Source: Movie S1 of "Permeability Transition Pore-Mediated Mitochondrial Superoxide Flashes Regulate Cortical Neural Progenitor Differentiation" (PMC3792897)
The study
The authors culture neural progenitor cells from the cerebral cortex of embryonic day 14.5 C57 mice, induce them to differentiate into neurons by removing the growth factors FGF2 and EGF, and ask how mitochondrial superoxide production behaves during this process and whether it plays a part in it.

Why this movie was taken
It is part of the basic description of the superoxide signal in live differentiating cells. The text cites it for cells at day 1 of differentiation; the caption calls them newly generated neurons. No drug treatment is mentioned. Cells were transfected with mt-cpYFP, a mitochondrial superoxide biosensor (green, brighter when superoxide rises), which also shows the shape and position of the mitochondria. Single-panel confocal view, 63x oil objective, room temperature. The methods give about 1.5 s per frame in series of 100 images over 150 s; this file has 21 frames, so it is probably an excerpt, and its exact timing is not stated. No clock or scale bar.

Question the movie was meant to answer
Does the mitochondrial superoxide signal change over time in these cells, and if so, where and how?

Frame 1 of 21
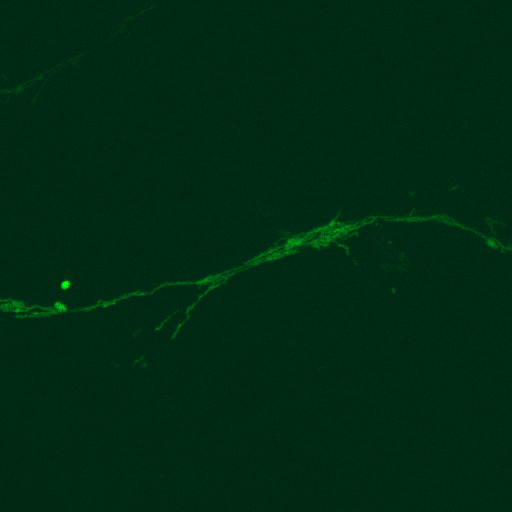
The cell is a young cortical neuron, or a progenitor turning into one, and its mitochondria are seen through mt-cpYFP held in their matrix. Those mitochondria pack the spindle-shaped cell body as interwoven filaments and continue as thin threads into a long process at each end, with a few entering short side branches. This layout suggests a bipolar cell already extending neurites, with mitochondria supplied along them to provide ATP and buffer calcium.

As electrons pass along the respiratory chain, some leak to oxygen and form superoxide, which matrix SOD2 normally removes. In other cells, mt-cpYFP shows a steady basal signal broken by "superoxide flashes": single mitochondria or connected stretches brighten abruptly and fade over roughly ten seconds or more, usually with a brief loss of membrane potential. The probe also responds to matrix alkalinisation, so a flash may be partly a pH event. The movie asks whether untreated differentiating cells produce such events.

Here the network looks to be at baseline: the signal is modest and fairly even, and the brighter patch in the cell body is probably overlapping mitochondria. Two compact bright bodies lie by the left-hand process; they could be rounded mitochondria, debris or active sites, and one frame cannot tell.

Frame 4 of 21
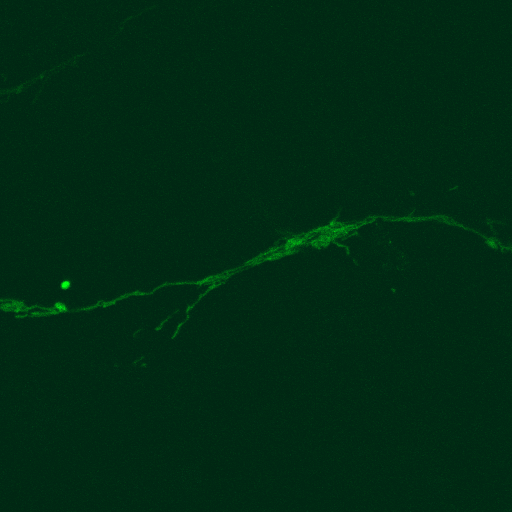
The neuron's mitochondria hold a steady basal mt-cpYFP signal, so superoxide production and removal look balanced and no flash begins in these four frames. One group on the lower flank of the cell body, beside the root of the short side branch, looks rounder in the current frame, but it is no brighter than in the frame before. A rounder outline at constant signal is more likely noise or a slight change in how overlapping filaments are sampled than the onset of a flash, which should lift one mitochondrion or a connected stretch clearly above its neighbours.

Elsewhere the network keeps its layout and signal, including in both long processes. The two compact bodies by the left-hand process stay constantly bright, which makes brief flashes there less likely and favours rounded mitochondria or debris.

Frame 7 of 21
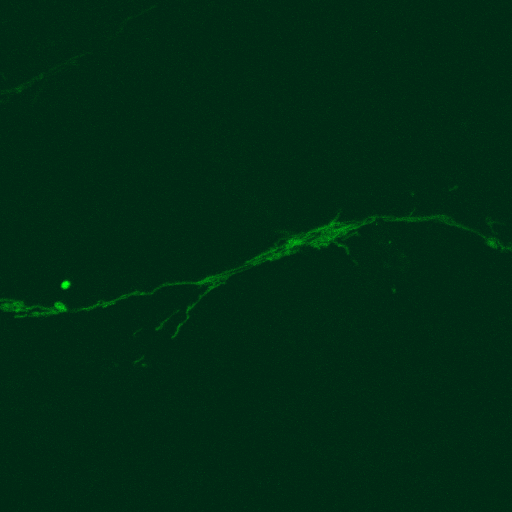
The mitochondria stay at their basal superoxide signal, and no flash has developed. The group on the lower flank of the cell body remains level with its earlier signal, so its rounder look three frames ago led to nothing.

The brighter knot in the middle of the cell body persists with no surge, as expected for densely packed mitochondria. The threads in both long processes and the side branches keep their places and signal, so no obvious transport is seen over these few frames; room temperature would probably slow it. Whole-cell signal varies by only one or two percent, which makes this a good baseline: a real flash would stand well clear of it. Superoxide production and removal therefore appear roughly balanced across the network, though slow matrix pH changes could be hidden in this signal.

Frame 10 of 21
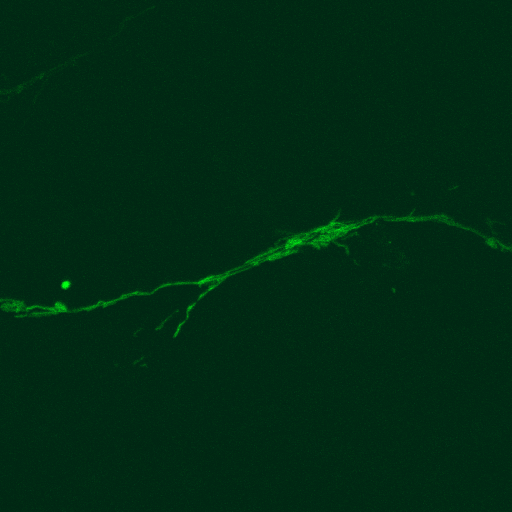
The neuron's mitochondria now raise their mt-cpYFP signal together, in what looks like the onset of a large superoxide flash. After holding at baseline until the previous frame, filaments brighten within a single frame step, and unevenly along the cell: by about 40 to 70% in the forked left-hand process and its branch, about 30% in the cell body, and 20 to 35% in the unforked process, least toward its far end. The separate short mitochondrion beside the fork, the short side branch under the cell body, the dense tangle at the far end of the forked process and the neighbouring cell's faint process hardly change, which argues against a rise in illumination or a general focus shift.

Such a selective rise probably means these filaments are electrically or physically coupled, so that a sudden change in respiration or membrane potential in one reaches the others; separate mitochondria answering a shared cell signal, such as calcium, could look similar. Matrix superoxide would then briefly outpace SOD2, perhaps with alkalinisation adding to the signal or even producing it. The gradient along the cell could mean the forked process leads; later decay would support a flash.

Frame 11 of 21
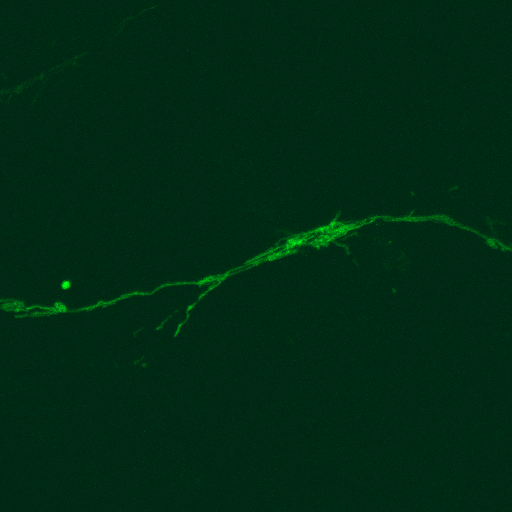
The flash now reaches its height in the cell body and the unforked process, while the forked process has already begun to fall. Mitochondria in the cell body climb from about 30% to 45% above baseline, strongest at the root of the short upper branch, and those along most of the unforked process from 20 to 35% up to 40 to 55%, with the largest gain farther out. In the forked process and its branch the signal slips instead.

This order, forked process, then cell body, then unforked process, suggests that the event travels along the cell within about a frame or two. Line-by-line scanning could shift the forked process slightly against the rest, but the outer unforked process lags parts of the cell body scanned at almost the same moment. In other cells connected mitochondria can equilibrate within milliseconds [PMC3981180], so a lag this long may point to relay from one mitochondrion to the next, or to a spreading cell signal such as calcium. The short branch beneath the cell body and the isolated mitochondria still do not respond. Filaments are no less sharp, so focus is unlikely to produce the gain.

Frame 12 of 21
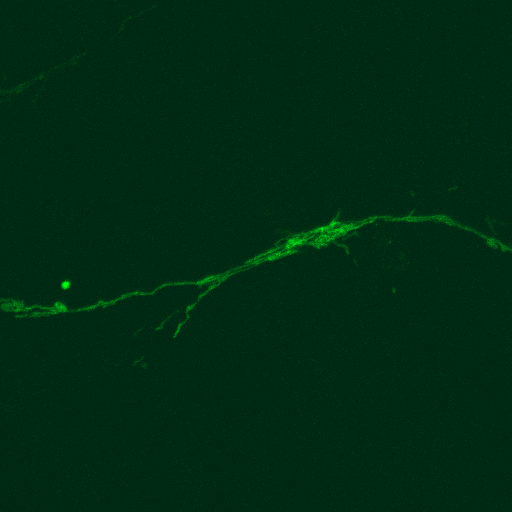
The neuron's mitochondria recover first in the forked process, where the rise came first. There the excess mt-cpYFP signal falls to roughly half of its peak, both in the filaments between the fork and the far tangle and in the parallel filaments leading to the cell body; the branch falls by a similar amount. The cell body keeps about 85% of its peak rise and the unforked process stays close to its maximum, at 40 to 50% above baseline along most of its length.

Early dimming where the rise came early is what a flash passing along the cell would give, with superoxide production falling back, SOD2 clearing the excess and matrix pH probably returning. The later regions would then follow on the same course. The filaments keep their layout, so their withdrawal or fragmentation does not explain the dimming. The short separate mitochondrion by the fork also looks slightly fainter, but by far less than the process beside it, so focus drift is at most a small contributor.

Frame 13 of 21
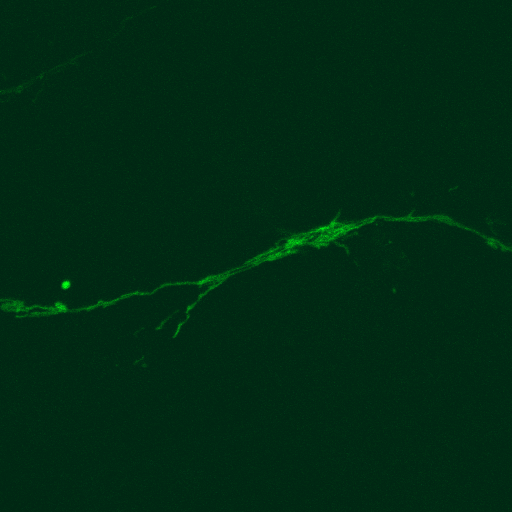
The recovery now reaches the cell body and the unforked process. Their mt-cpYFP signal falls together, from about 35 to 40% to about 27% above baseline in the cell body and from 40 to 50% to about 30 to 35% along most of the unforked process; the root of the short upper branch dims too. The forked process, which fell sharply one frame ago, now barely changes. This order repeats the order of the rise and fits a flash subsiding in turn along the cell, with superoxide production probably slowing while SOD2 clears the excess and matrix pH returns.

The fall is gradual compared with the rise, as flashes in other cells usually are, and the signal is still well short of baseline. The filaments keep their layout, so the network itself is not breaking up. Some small mitochondria outside the main bundle look slightly fainter, while the isolated one below the unforked process hardly changes, so focus drift can explain little of this. Continued dimming would strengthen the case for a flash.

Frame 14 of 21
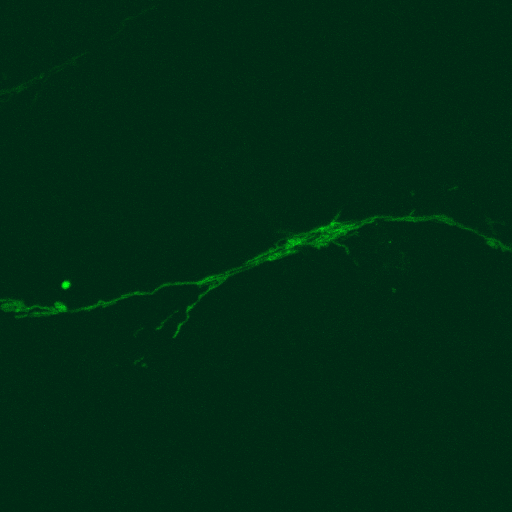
The mitochondria continue to recover throughout the cell body and along the unforked process. The cell body falls from about 27% to about 15% above baseline, the central knot losing about half of its remaining excess, as much as the part nearest the unforked process, while the root of the short upper branch loses less. The unforked process drops to between 18 and 28%. Matrix superoxide therefore seems to be returning toward its basal balance, as SOD2 clears it faster than the respiratory chain makes it, with pH recovery perhaps contributing.

Simple loss of focus is a weak explanation: the filaments dim without becoming less sharp, and the small mitochondrion below the unforked process does not dim with them. The isolated mitochondrion farther below now looks lobed rather than oval, but at this size a slight change in its tilt or depth would do that, so I would not call it fission. The main network stays continuous, consistent with a reversible flash rather than lasting damage.

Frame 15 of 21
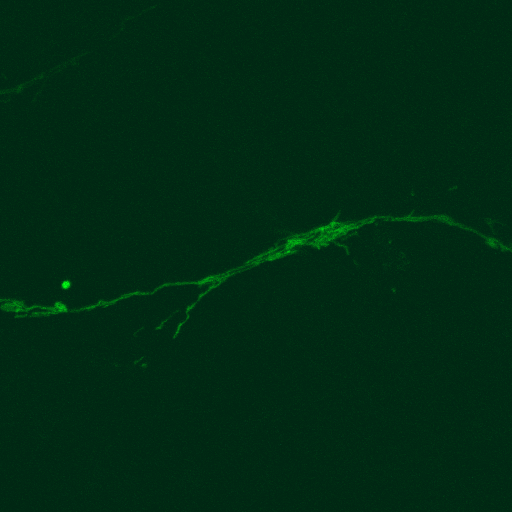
The cell body's mitochondria are still easing toward their basal mt-cpYFP signal, in a smaller step, to about 10% above baseline. The central knot and the part nearest the unforked process dim a little, as does the inner part of that process, while the forked process holds roughly level at 5 to 25%. The forked process, first to fall, is therefore not the first to finish: a slow tail there would fit SOD2 clearing the last excess superoxide, or matrix pH settling slowly.

A small rounded mitochondrion beyond the tip of the forked branch, outside the main network, is now brighter than at any earlier moment, by about 40 to 50%, while the thin mitochondrion beside it is unchanged. This could be a local superoxide or pH rise, or that mitochondrion turning or moving into focus. The main filaments remain continuous and about as sharp as before, so there is still no sign that the event fragmented the network, and no second network-wide rise has begun.

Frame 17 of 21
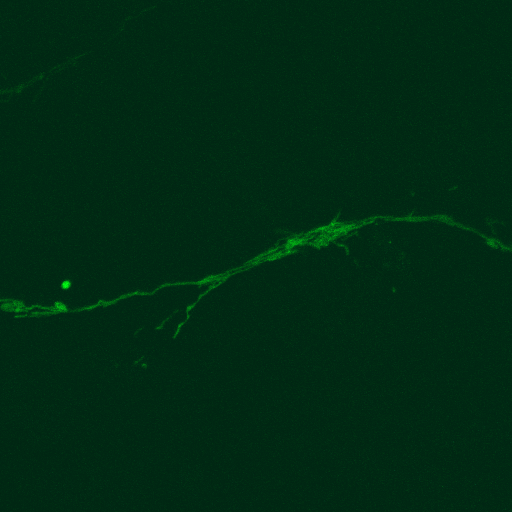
The cell body's mitochondria are almost back at their basal mt-cpYFP signal, within about 2 to 4% including the central knot, while most of the forked process, its branch and the unforked process still lie roughly 5 to 20% above it. The fall is gradual across two frame steps, as expected if superoxide production has slowed and SOD2 is clearing the remainder, with matrix pH probably settling too.

The neighbouring cell's process, which took no part in the rise, keeps its signal, so weaker illumination or general bleaching is an unlikely cause of this return. The compact body above the forked process has lost about a tenth of its starting signal, however, so a little bleaching or focus drift may be mixed in. The rounded mitochondrion beyond the tip of the forked branch stays about 50% brighter, with its thin neighbour still unchanged. Its slow climb and plateau differ from the abrupt rise and prompt decay of the network, so a change of depth or orientation is at least as likely as a flash. The main filaments remain continuous, consistent with a reversible event.

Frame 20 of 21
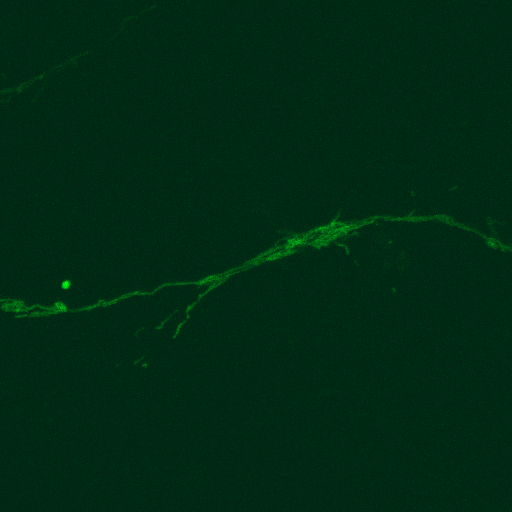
The neuron's mitochondria are in the slow tail of recovery, with matrix superoxide probably near its basal balance as SOD2 clears what the respiratory chain makes. The cell body changes little and sits at its starting mt-cpYFP signal, while the forked process and its branch still ease down, the branch from about 20% to 6% above baseline. The forked process therefore rose and began to fall first yet settles last, so its mitochondria may clear the last excess, or restore their pH, more slowly.

The compact body above the forked process and the short branch beneath the cell body, neither of which joined the rise, are now about a tenth below their starting signal. Slight bleaching or focus drift may thus help the last steps down, though it is too small to explain the earlier decay.

A fast rise followed by gradual decay, with filaments still continuous, best fits one reversible, network-wide flash. If frames are 1.5 s apart, it has lasted about 15 s, within the range reported elsewhere, about 8 s for pH flashes [PMC5331265] to about 20 s in muscle [PMC2946926]. No second network-wide rise has begun.

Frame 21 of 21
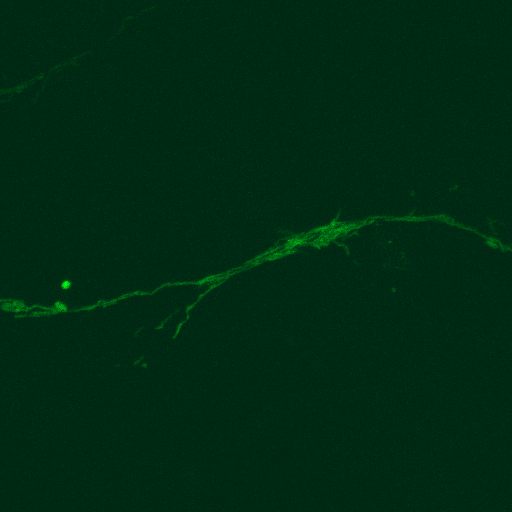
The neuron's mitochondria end the movie close to a steady state, with superoxide production and removal probably near balance again: mt-cpYFP in the cell body and both processes changes no more than its usual flicker, and no second network-wide rise begins. Only the forked branch and parts of both processes may still lie slightly above their starting level. The short branch beneath the cell body dims, most likely from a small focal shift, since it never joined the event. The isolated mitochondrion farther below looks compact again rather than lobed, which supports a change of depth or tilt, not fission, as the reason for its changing shape.

Over the whole clip, this untreated cell most likely produced one widespread flash that began in the forked process, reached the cell body and unforked process within a frame or two, and decayed slowly, while its filaments stayed continuous. The trigger, the means of spread, the share due to matrix pH and any role in differentiation cannot be read from this movie.

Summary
This young cortical neuron fills its spindle-shaped cell body and two long processes with interwoven mitochondrial filaments. Their respiratory chain leaks some electrons to oxygen, forming superoxide that SOD2 normally clears; mt-cpYFP was used here to report the balance, and also responds to matrix pH. Assuming 1.5 s per frame, the clip lasts about 30 s. The mitochondria held within about 2% of baseline until frame 9 (about 12 s). At frame 10 (about 13.5 s) the forked process and its branch jumped by about 40 to 70%, the cell body by 30% and the unforked process by 20 to 35%. At frame 11 the forked process was already falling, while the cell body reached about 45% and most of the unforked process 40 to 55%. Whole-cell signal then fell from 37% above baseline to 13% by frame 14, 4% by frame 17 and 1% by frame 21. The main network kept its layout throughout. This most likely was one reversible flash that spread along the cell. Focus changed too little to produce it.

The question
Yes, in this cell. The mt-cpYFP signal is steady (frames 1–9), rises fast (frames 10–11) and decays slowly (frames 12–20), as a flash would. It involves most connected-looking filaments but spares the short branch beneath the cell body, the tangle at the far end of the forked process, isolated mitochondria and a neighbouring cell's process. The order is forked process, cell body, unforked process, within a frame or two. One rounded mitochondrion outside the network brightened by about 50% from frames 14–16 and largely stayed so; it may be a local event or a change of depth. One event in one cell gives no frequency, and the movie cannot show any role in differentiation. Nor can it separate superoxide from pH: later work concludes that such flashes are matrix alkalinisations and that cpYFP does not sense superoxide [PMC5331265], which others dispute.

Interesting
First, the flash appeared to travel. Line-by-line scanning explains part of the forked process's lead, but the outer unforked process lagged parts of the cell body scanned almost simultaneously. Contiguous mitochondria can equilibrate within milliseconds [PMC3981180], so seconds of delay suggest relay or a calcium wave. Confidence is moderate for the order, low for the cause. Faster imaging with TMRM and a calcium indicator, plus matrix photoactivation to map continuity, would separate these.

Second, the forked process fell first but settled last, its branch still about 20% up at frame 17 when the cell body was nearly at baseline. Its mitochondria may restore pH or clear superoxide more slowly. Confidence is moderate for the tail, low for the cause. A pH sensor such as mt-SypHer in matched cells would test whether pH recovery sets it.

Third, nearly the whole network took part. The paper's other movie shows the contrasting pattern, in which a few short stretches of mitochondria in a neurite roughly double their signal and decay while the rest stay quiet. Mitochondrial connectivity may set the size of a flash; blocking fission enhances spread in other cells [PMC3981180]. Confidence is low, from one cell of each kind. Recording many cells before and after altering Drp1 or OPA1 would test it.

